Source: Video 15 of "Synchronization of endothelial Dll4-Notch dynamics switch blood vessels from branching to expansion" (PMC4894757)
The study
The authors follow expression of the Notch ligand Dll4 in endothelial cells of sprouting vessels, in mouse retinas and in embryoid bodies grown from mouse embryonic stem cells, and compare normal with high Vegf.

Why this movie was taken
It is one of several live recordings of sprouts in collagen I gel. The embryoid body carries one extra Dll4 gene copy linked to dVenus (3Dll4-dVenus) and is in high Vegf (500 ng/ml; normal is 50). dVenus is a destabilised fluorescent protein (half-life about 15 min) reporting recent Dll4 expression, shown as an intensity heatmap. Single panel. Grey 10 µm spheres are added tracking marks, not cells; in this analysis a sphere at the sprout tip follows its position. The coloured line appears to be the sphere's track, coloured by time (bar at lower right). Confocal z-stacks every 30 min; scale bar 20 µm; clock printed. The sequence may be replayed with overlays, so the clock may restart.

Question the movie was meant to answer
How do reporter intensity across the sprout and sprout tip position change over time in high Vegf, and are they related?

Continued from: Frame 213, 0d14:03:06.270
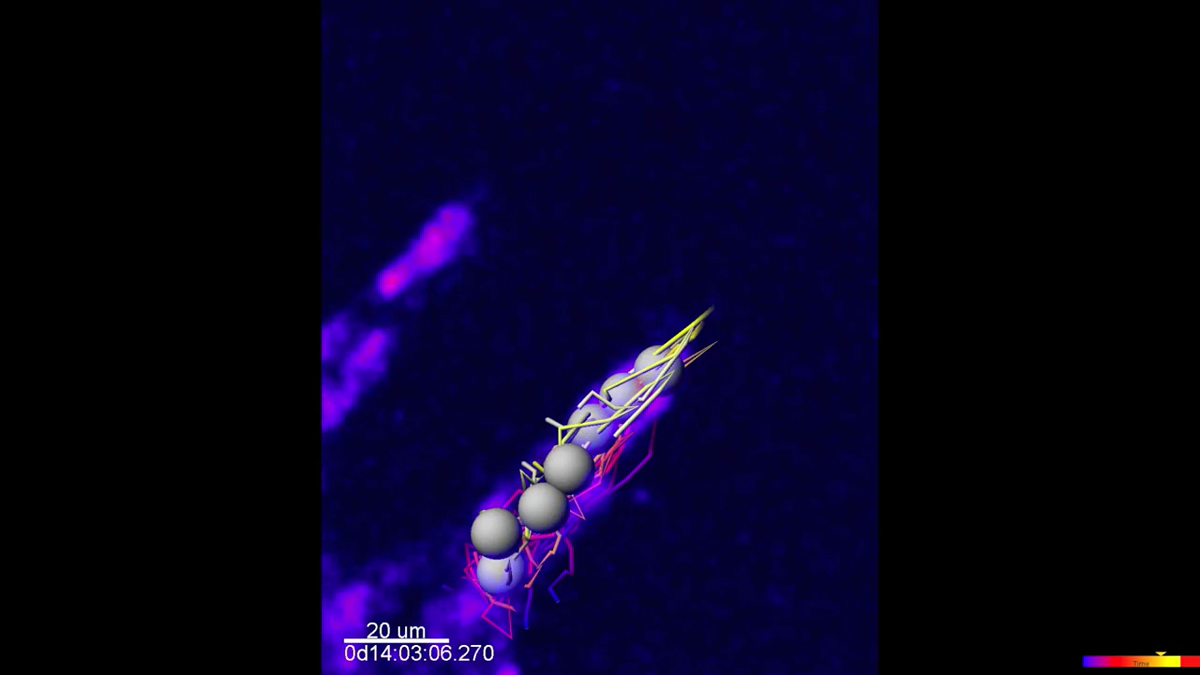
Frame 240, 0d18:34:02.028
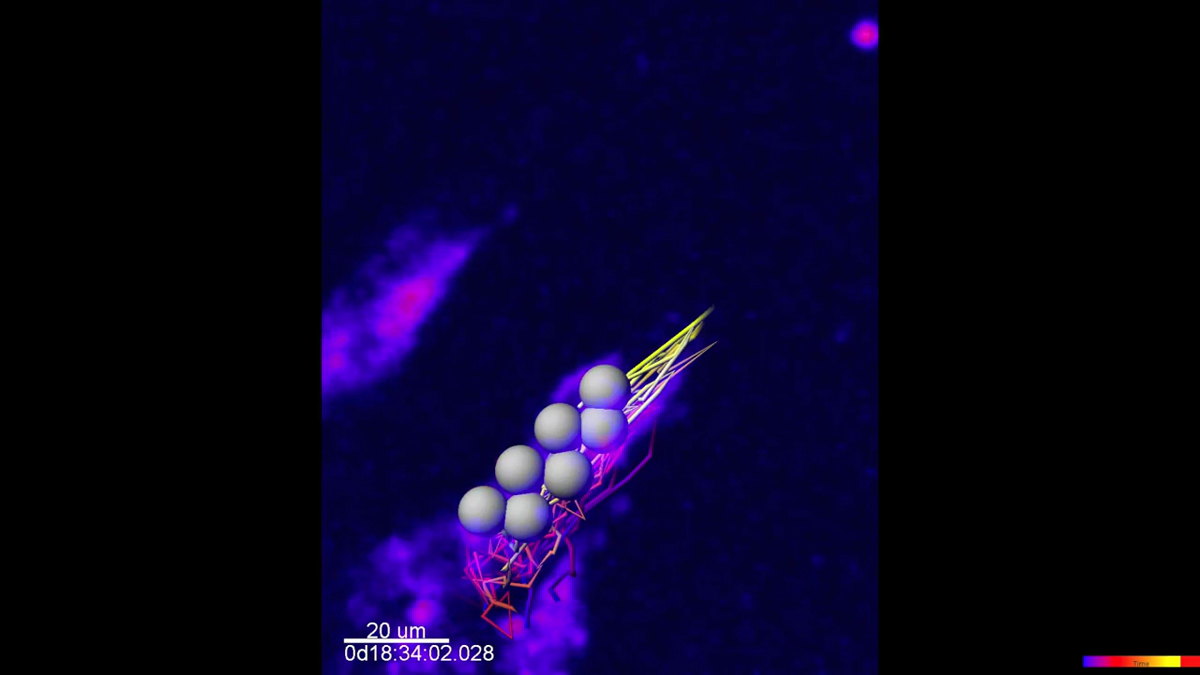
The leader cell throws out and takes back a long process twice, then gathers into a shorter, broader front. The tip sphere gains about 13 µm by 14.5 h, loses roughly 10 µm by 15.5 h, jumps 14 µm by 16 h, then falls back nearly 30 µm by 17.5 h and recovers only 3–4 µm by 18.5 h. Its net loss is about 11 µm. The process is thin and dim in reporter, so some of this may be signal fading below detection, not true withdrawal.

As the front retreats, the tracked column shortens from about 60 µm to just over 30 µm, and its spheres move from single file to two abreast. Cells are probably packing together or thickening, though sampling could exaggerate this.

Uncovered edges of the front keep moderate dVenus after the retraction, so a large tip reversal needs no matching fall in Dll4 there. In the neighbouring sprout, the front cell dims by 17 h as a rear cell brightens, then that peak shifts slightly forward: again opposite changes, not synchrony.

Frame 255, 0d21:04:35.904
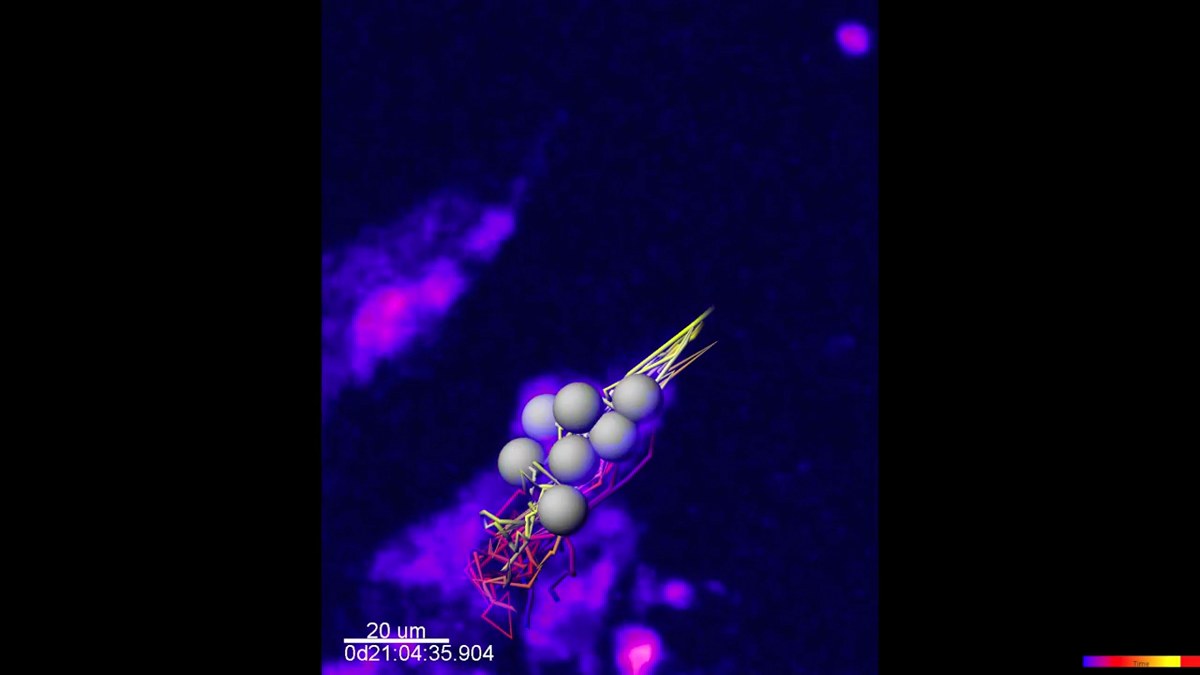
The main sprout makes one last overshoot and recoil, ending only a few µm further along its axis than at 18.5 h. Its tip sphere gains about 15 µm by 19 h and 7 µm more by 19.5 h, slips back about 5 µm by 20 h, then drops roughly 13 µm by 20.5 h. The sphere recoils further and earlier than the faint visible edge because it returns to the cell body once the process dims. This again looks like protrusion without lasting migration. Spheres line up during extension and crowd abreast at the blunt front afterward, probably as cells shorten and pack.

The exposed front flank is brightest in dVenus at 19–19.5 h and somewhat dimmer by 20 h, before the largest retraction. The fall is only partial, though, and earlier cycles did not pair high Dll4 with reach; spheres also hide the tip. At 21 h the neighbouring sprout's rear cell brightens behind its reaching front. The sprouts show fluctuating Dll4, but neither sustained synchrony nor a consistent link to advance.

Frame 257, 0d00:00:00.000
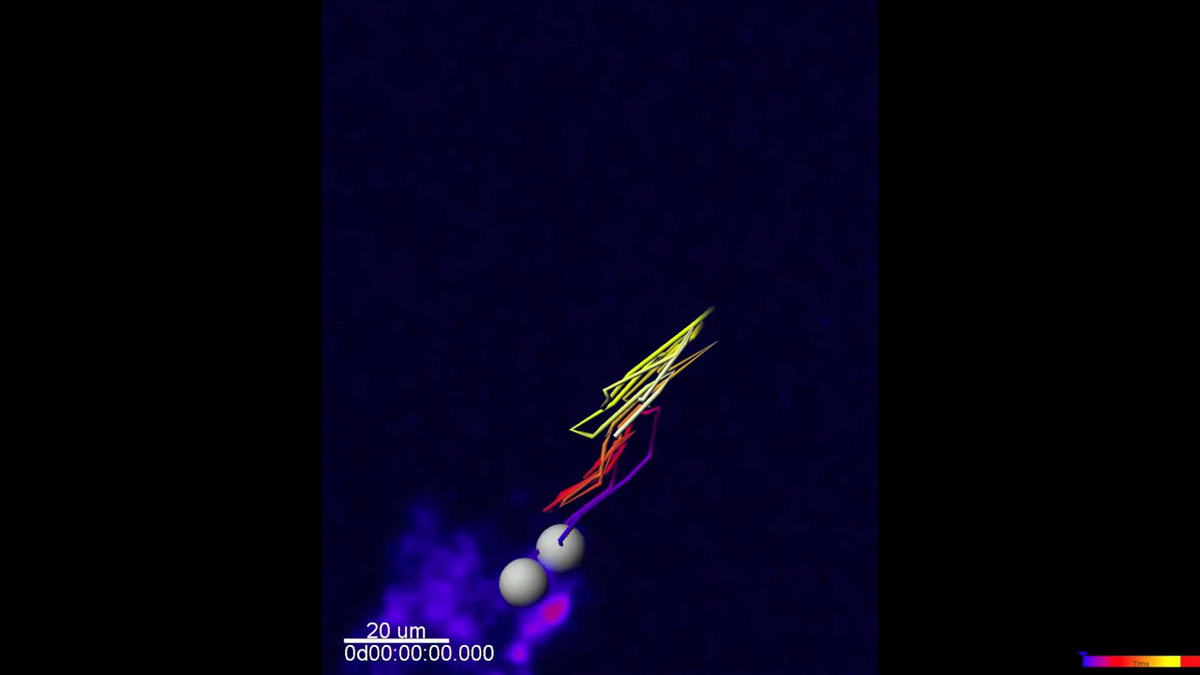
The sprout has not reset: the recording replays from 0 h, now with only two front markers, probably to isolate the leading region from its followers. With most spheres gone, the start state is easier to read. The strongest dVenus again lies just behind the front, and the other lobe is dim and patchy, so recent Dll4 expression does not peak at the visible tip, though the spheres still cover part of it.

The isolated paths suggest a ratchet. The leading path first reaches about 32 µm and falls back in the middle period to roughly 13 µm ahead of its start, with the second marker's path about 10 µm closer to the base. Later it swings between about 27 and 54 µm. Each reach is mostly lost, but the later retreats stop further out than the first ones, probably because cell bodies and adhesions consolidate some ground behind transient protrusions. The middle-time tangle near the base is missing here, so it belonged largely to followers.

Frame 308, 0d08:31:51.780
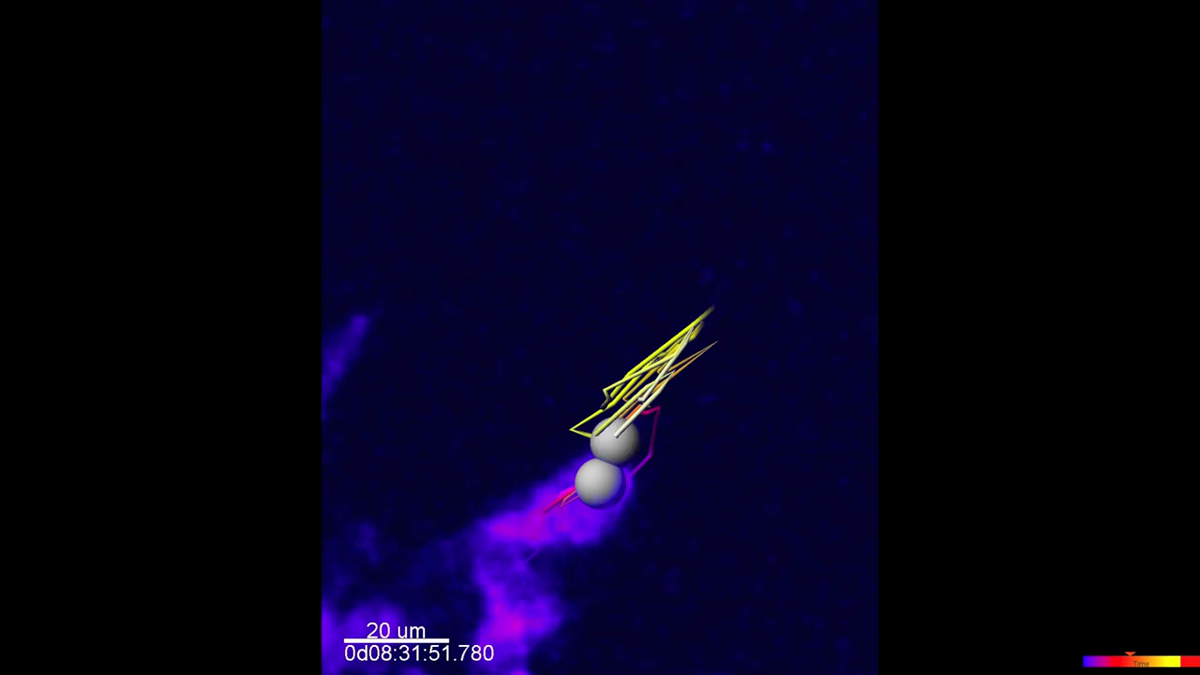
The leading region reaches out before its followers close the gap, which supports part of the ratchet I proposed. The front gains about 27 µm by 2.5 h while the dVenus-positive mass lags, and by 4 h little reporter links them, through low Dll4 or a thin connection. By 5.5 h a brighter mass abuts the rear marker as the front recoils, so ground is probably kept because followers move in. The mass gives some back by 7 h, then presses forward again with the front, which reaches furthest at 8 h and slips slightly by 8.5 h. At its furthest retreat, near 6.5–7 h, the tip is still about 13 µm ahead of its start. The two markers stay roughly 8–12 µm apart and move nearly in step, so they likely sample one leading cell or process.

Follower dVenus rises from about 5 h while the front is retreating and stays up during the regrowth, so Dll4 again does not follow direction. The leader's exposed edge brightens in the same period, so this is a slow rise shared along the sprout, although crowding as it shortens could contribute.

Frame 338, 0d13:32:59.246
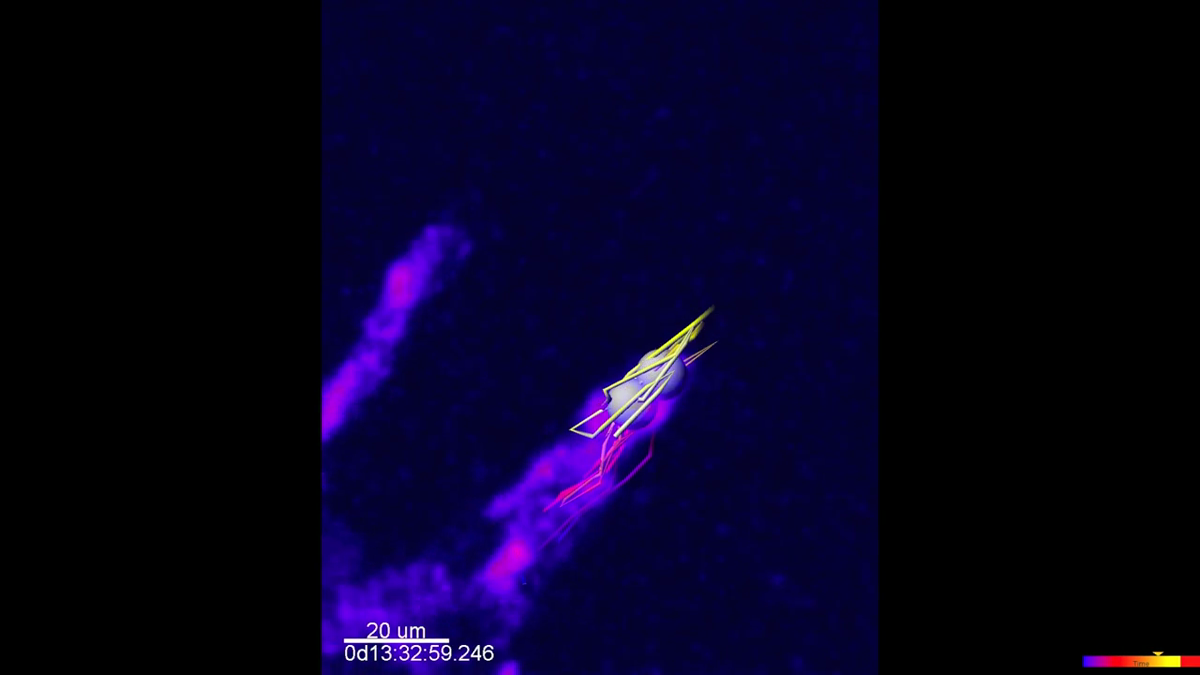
The leading region recoils, regains its ground, then overshoots and recoils again, ending further out as the sprout stretches, which adds to the ratchet idea. The front marker slips back about 7 µm by 9 h, recovers by 10 h and creeps onward to 12.5 h. It then jumps about 15 µm by 13 h and loses about 11 µm by 13.5 h, ending about 15 µm ahead of 8.5 h. Reporter-positive bodies stay joined to it as the broad mass narrows into a column, yet the bright rear patch stays almost in place. Ground is thus kept here largely by elongation of cells between front and rear, so I gave too much weight to followers moving in.

dVenus in the middle cells is fairly high at 11.5–12.5 h during slow advance, then dims by 13–13.5 h while the front body and rear patch stay bright, showing neither a shared swing nor a clear link to speed. Stretching may itself thin the middle signal.

The neighbouring sprout also reaches first and fills later: a faint, thin process extends by 11.5 h, and brighter cell body occupies it by 13.5 h with little more tip gain. Forward movement of a bright cell or new Dll4 expression could explain that.

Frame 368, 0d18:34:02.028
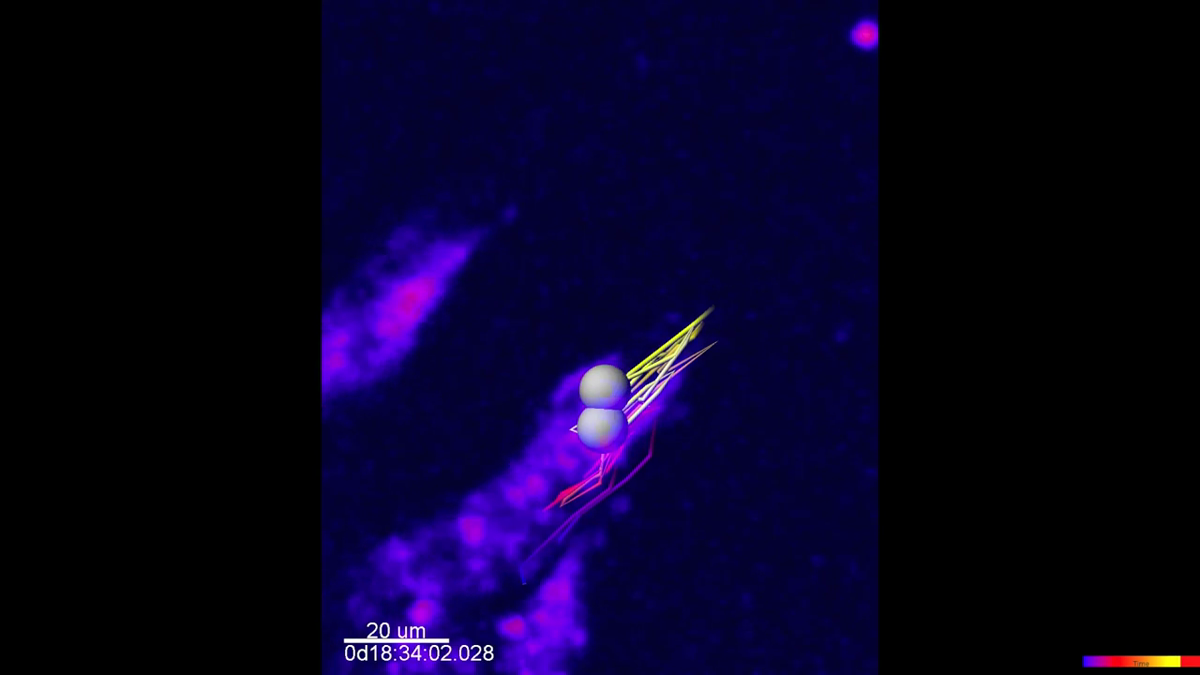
The leading region extends a process, loses it, and keeps its cell-body front, which supports the ratchet. The front marker gains about 11 µm by 14.5 h, slips back about 10 µm by 15.5 h and reaches out again by 16 h, about 15 µm ahead of 14 h. It falls back about 5 µm by 16.5 h and over 20 µm more by 17.5 h, yet the dVenus-positive body ends in nearly the same place. The big reversal is therefore probably loss of a thin process, or its reporter, more than cell retreat. The markers then sit abreast on a broadened front.

A gap behind the leader, bridged by a thin strand at 16 h, fills by 16.5 h, just before the largest recoil. Followers moving in may therefore matter more than I allowed last time, though the strand brightening or the leader sagging back could also close it.

The leader brightens by 15.5 h, but the followers stay dim until 16 h, brighten from 16.5 h and peak near 17.5 h; by 18.5 h they dim again while the leader stays bright. This is a delayed, partial sharing, not a common pulse. The followers' rise coincides with recoil, but a shortening, thickening sprout would also look brighter, and one cycle cannot establish a link.

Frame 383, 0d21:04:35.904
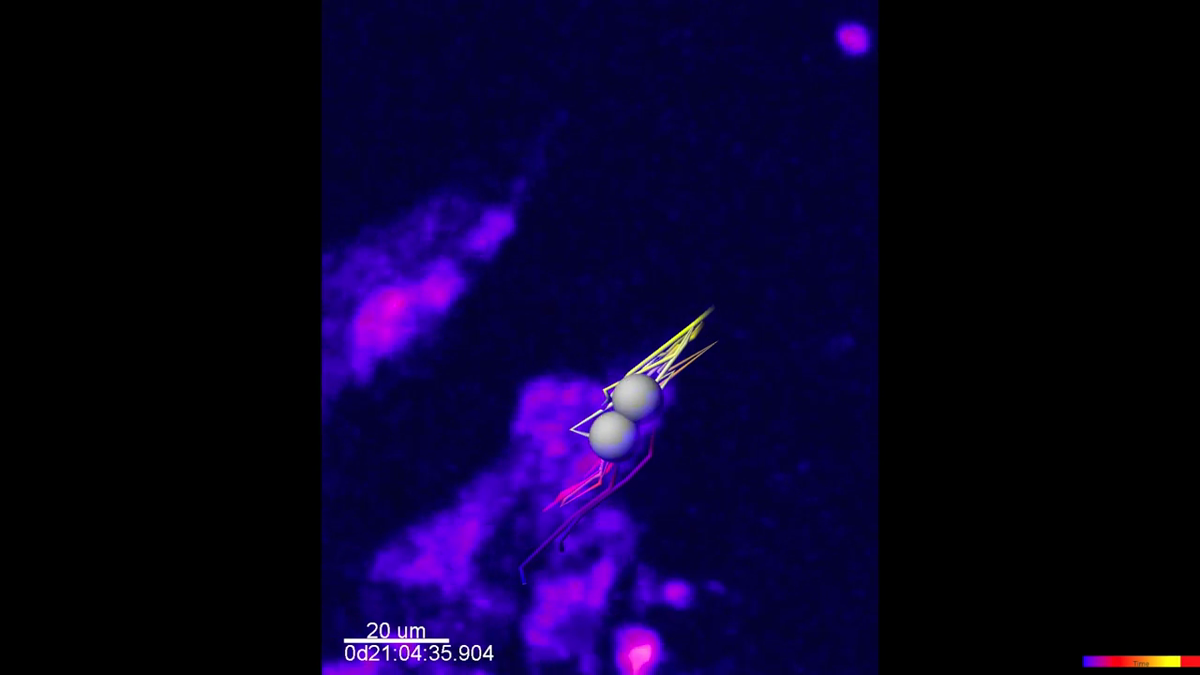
The leading region throws out its last long process and loses it while its cell-body front stays near the same place. Both markers advance together, the front one by about 15 µm by 19 h and 7 µm more by 19.5 h. They slip by 20 h and recoil about 13 µm by 20.5 h, for a net gain of only a few µm. The ratchet is therefore weak here: the front body broadens into a blunt lobe, probably by contraction or spreading, instead of following the process into the gel.

dVenus in the front body is brightest during the reach, dims partly at 20 h, holds through the recoil at 20.5 h, and fades only partly more by 21 h. The large recoil therefore has no matching drop of its own.

Rear followers brighten slightly as the front fades, and the neighbouring sprout's rear cell brightens separately. Dll4 thus fluctuates, but these last hours show no synchrony along the sprout and no consistent link to tip position. The gap widening beside the flanking cells is probably space between branches, not clearly a lumen.

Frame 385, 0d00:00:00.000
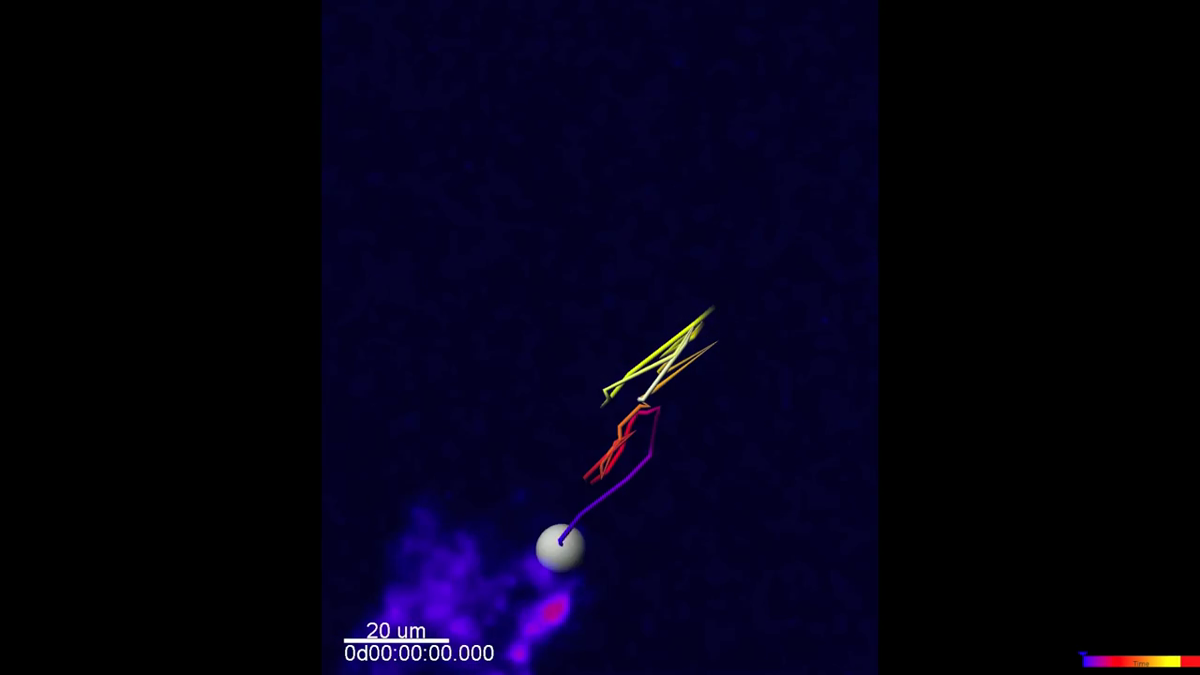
The sprout has not reset: the recording replays from 0 h with one tip marker, so the path now follows the extreme front alone. It gives the ratchet idea qualified support. The tip first reaches about 32 µm, recoils to roughly 13 µm in the middle period, regains about 31–35 µm, then later swings between about 27 and 54 µm. The limit of retreat therefore ends about 15 µm or more further out than at first, probably as cell bodies and adhesions hold ground behind transient processes. It does not move out steadily, though: some late recoils stop near 40 µm before a deeper one returns to about 27 µm. The tip finishes about 32 µm ahead, no further than its first reach, so later probing adds little lasting tip advance.

The strongest dVenus lies about 12 µm behind the marked tip, just beyond a narrow dim band. It could be the leader's own cell body behind a dim process, or a separate neighbour, so my reading that a follower is Dll4-brightest is less certain.

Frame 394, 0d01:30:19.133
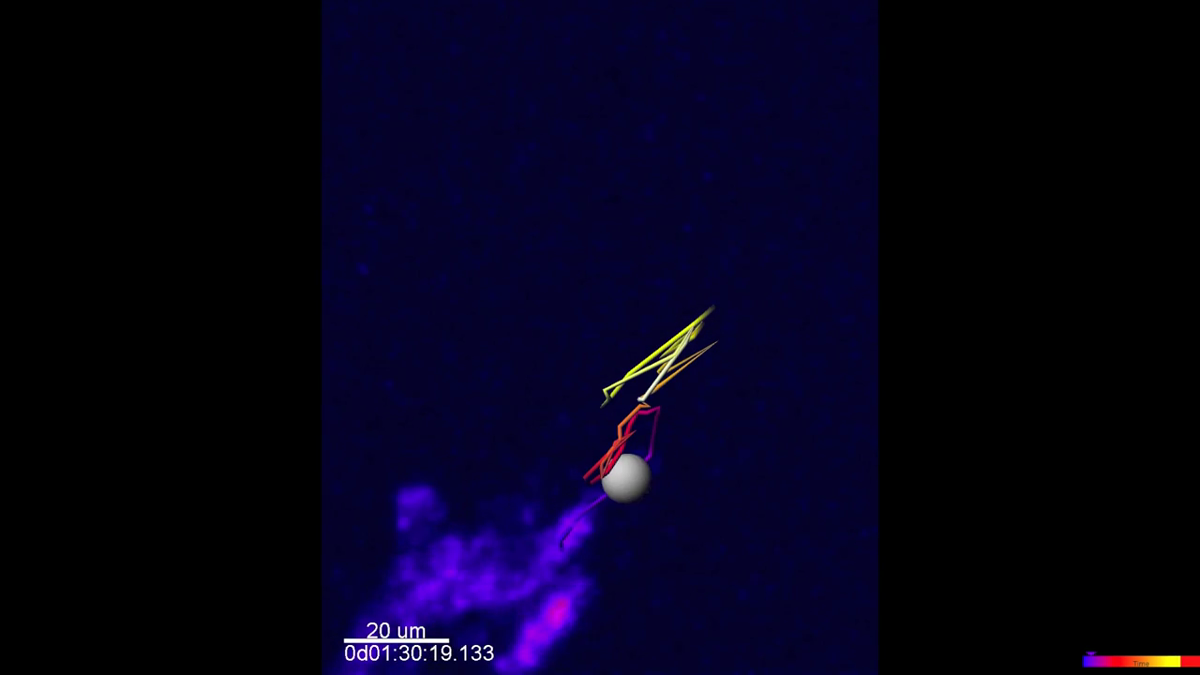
The leading process sets out from the dimmer lobe, not from the Dll4-brightest cell. The tip accelerates, gaining about 2, 6 and then 11 µm in successive half hours, while a reporter-positive arm forms behind it, faintly joined to the broad lobe by 1 h and thicker by 1.5 h. Its growth ahead of a nearly stationary lobe suggests protrusion or stretching, probably driven by actin, more than whole-cell migration.

The brightest cell stays in place across a dark gap, with little change in dVenus. This weakens my last suggestion that it is the leader's own body; it is more likely a neighbour, although a dim connection could be missed.

The lobe and arm brighten modestly as the tip advances, and a patch at the lobe's far flank becomes distinct, perhaps another protrusion. New Dll4 expression or cells entering focus could explain this. Because the brightest cell does not rise with them, there is no sprout-wide synchrony here, and the highest Dll4 does not mark the advancing tip.

